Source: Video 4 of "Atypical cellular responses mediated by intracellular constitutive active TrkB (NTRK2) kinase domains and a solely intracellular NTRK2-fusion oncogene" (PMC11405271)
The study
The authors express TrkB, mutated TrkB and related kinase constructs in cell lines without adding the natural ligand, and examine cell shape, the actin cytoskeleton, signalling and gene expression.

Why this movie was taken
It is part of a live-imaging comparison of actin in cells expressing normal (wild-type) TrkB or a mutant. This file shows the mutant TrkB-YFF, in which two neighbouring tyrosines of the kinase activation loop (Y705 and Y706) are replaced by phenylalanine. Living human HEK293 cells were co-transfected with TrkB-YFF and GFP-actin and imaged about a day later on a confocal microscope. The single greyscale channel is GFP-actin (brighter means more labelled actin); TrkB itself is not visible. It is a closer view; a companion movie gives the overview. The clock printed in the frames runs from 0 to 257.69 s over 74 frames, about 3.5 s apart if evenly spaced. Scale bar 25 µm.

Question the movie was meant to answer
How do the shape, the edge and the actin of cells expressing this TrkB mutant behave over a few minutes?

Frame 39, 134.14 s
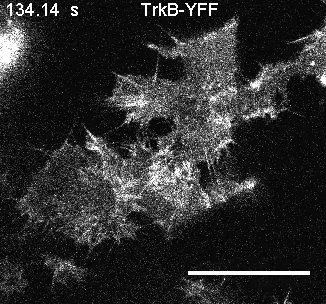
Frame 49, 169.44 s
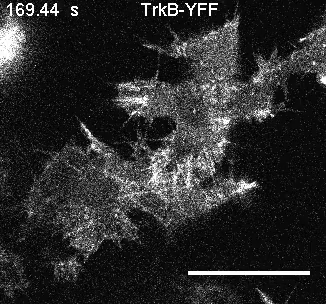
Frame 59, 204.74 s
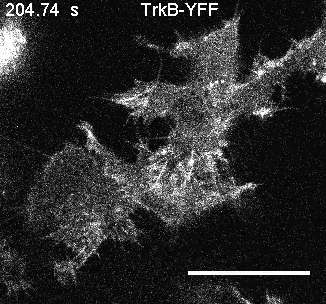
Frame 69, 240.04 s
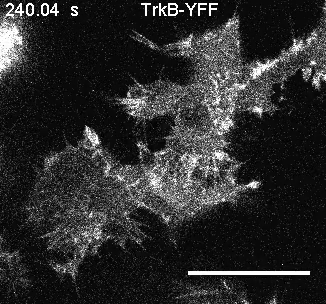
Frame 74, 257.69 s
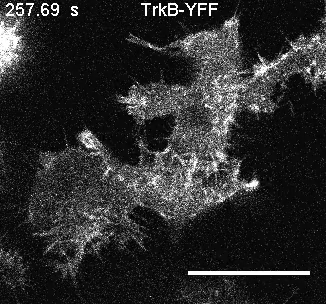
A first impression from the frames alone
A slender filopodium turns into a bright-rimmed paddle. Seen: a needle-like spike, sharp at about 159-169 s, shortens slightly, gains a blunt tip by about 190-219 s, and is a broad paddle with a bright outline and dimmer core by 247-258 s. Known: filopodia usually shorten by tip disassembly or retrograde flow and stay thin. Inference: the spike may have become a small folded sheet, a membrane swelling lined by cortical actin, or a buckled bundle splayed into a loop. The outlined form fits a sheet or swelling better than compacted filaments. I do not know of this as a standard filopodial fate, but one example cannot establish novelty.

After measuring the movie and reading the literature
A cell spike widens into a paddle
Over about 80 seconds one thin actin spike on a cell edge gains a sheet along its sides and ends as a broad paddle, most likely ordinary ruffling; the bright outline reported around it is no stronger than normal actin texture.

One part of the finding came out against the first reader, so it goes first. The bright outline around a dimmer core is not distinctive. A closed-ring search gave the paddle a held-out rim-to-core ratio of 1.32, but 29 of 68 windows on ordinary cell areas did as well, while the same search clearly found a real dark gap between cells. A simpler test agreed. The unevenness is reproducible between frames and hand-placed profiles show three ridges, yet it looks like ordinary actin texture.

The widening is real, in one event. At frames 44-50 the protrusion is a single line 0.6 µm wide; by 70-74 it is about 3 µm across. Length falls from 7-8 to 5-5.5 µm while its actin signal rises 1.7-fold. The cell cluster as a whole does not brighten (52.4 to 52.9), although a local tilt into focus is still possible. A neighbouring filopodium, measured as a comparison, stays 0.4-0.6 µm wide until it can no longer be detected, so one of the two followed on this border widened.

The spike was not a plain filopodium to begin with. The same site is a pointed sheet in the first ten frames, narrows to a spike, carries a small fold, and becomes a spike again. In the final change a dim veil appears on the left of the shaft at frames 50-56 and on the right at 58-66, with the shaft still visible between.

Spikes joined by veils that fold backward are what ruffles are made of, and I put ruffling at about 0.7. The veil and the widening are seen; the folding, branched actin and cause are untested, because there is one plane and one label. A buckled bundle (about 0.13) and a sheet tilting into focus (about 0.1) remain.

By eye, the right-hand tip of the same cell, another YFF cell and one spiky cell in the TrkB-wt movie show related spike and sheet changes, but neither of the two cells from the other movies repeats the full sequence. Movie 4 is a crop of Movie 3. I made no blind count, and nothing ties the event to the mutation.

The paper prints the event in Fig. 2B at 165.91-250.63 s and calls it typical dynamic filopodia; passages I read do not describe the widening. The nearest paper opened reports ruffle-like activity within filopodia. What is left is one more example of a known behaviour.

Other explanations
1. Buckled or coiled bundle splayed into a loop: about 0.13. For: the tip bends at frames 53-62; HEK293T filopodia bend and buckle (PMC8960877). Against: shaft remains next to a diffuse veil, final width >3 µm, more signal; no closed loop above texture.
2. Pre-existing raised sheet tilting or drifting into focus: about 0.1 alone, and possibly part of the signal rise. For: one plane only. Against: veil extends continuously from the shaft over about 10 frames; cluster brightness constant.
3. Membrane swelling or bleb lined by actin: about 0.05. Against: interior far above background (about 127-138 v 12), internal ridge in profiles, tapered irregular form, no distinct closed rim.
4. Two crossing filopodia or plain noise as the cause of the widening: about 0.02. Against: one 0.6 µm peak at frames 44-50 and progressive widening over more than 20 frames. For the rim alone, ordinary texture cannot be ruled out.

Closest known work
Nearest: PMC2639383 (passages opened): filopodia of spreading mouse fibroblasts contain Arp2/3 patches that behave like lamellipodial ruffles, with possible filopodium-lamellipodium transitions. Same: sheet-type activity within a filopodium (inferred here). Differs: cell type, molecular markers, no paddle in the passages read. Left as new: only one further example, in HEK293 cells with TrkB-YFF, without markers.
PMC11507850 (review, passages opened): linear ruffles consist of spike-like columns and veils that fold backward, form within about 1 min and cycle. Differs: not one isolated spike.
PMC2910478 (passages opened): microspikes, filopodia and retraction fibres described as interconvertible.
PMC8960877 (passages opened): HEK293T filopodia bend, rotate and buckle; supports the loop rival.
PMC4167701 (passages opened): lamellipodia overrun filopodia and cycle.
PMC3791455 (passages opened): a filopodium holding a bacterium induces local lamellipodium protrusion; contact-triggered, unlike here.
PMC10047565 (passages opened): ruffling fronts with filopodia without capping protein; distant.

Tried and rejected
Bright closed rim as evidence: withdrawn after the null tests. Simple vesicle or ring: not supported. General brightening or focus shift: not seen. Mutant-specific behaviour: not supported, as a spiky cell in the TrkB-wt movie shows rod/sheet changes. Splice or duplicate artefact: rejected. Per-row median width was too coarse, showing only 1.2 to 2.5 µm because it mixed base and tip; replaced by straightened profiles. The first right-tip crop cut off the structure and was redone. Movie 3 as an independent repeat of this event: rejected, same recording.

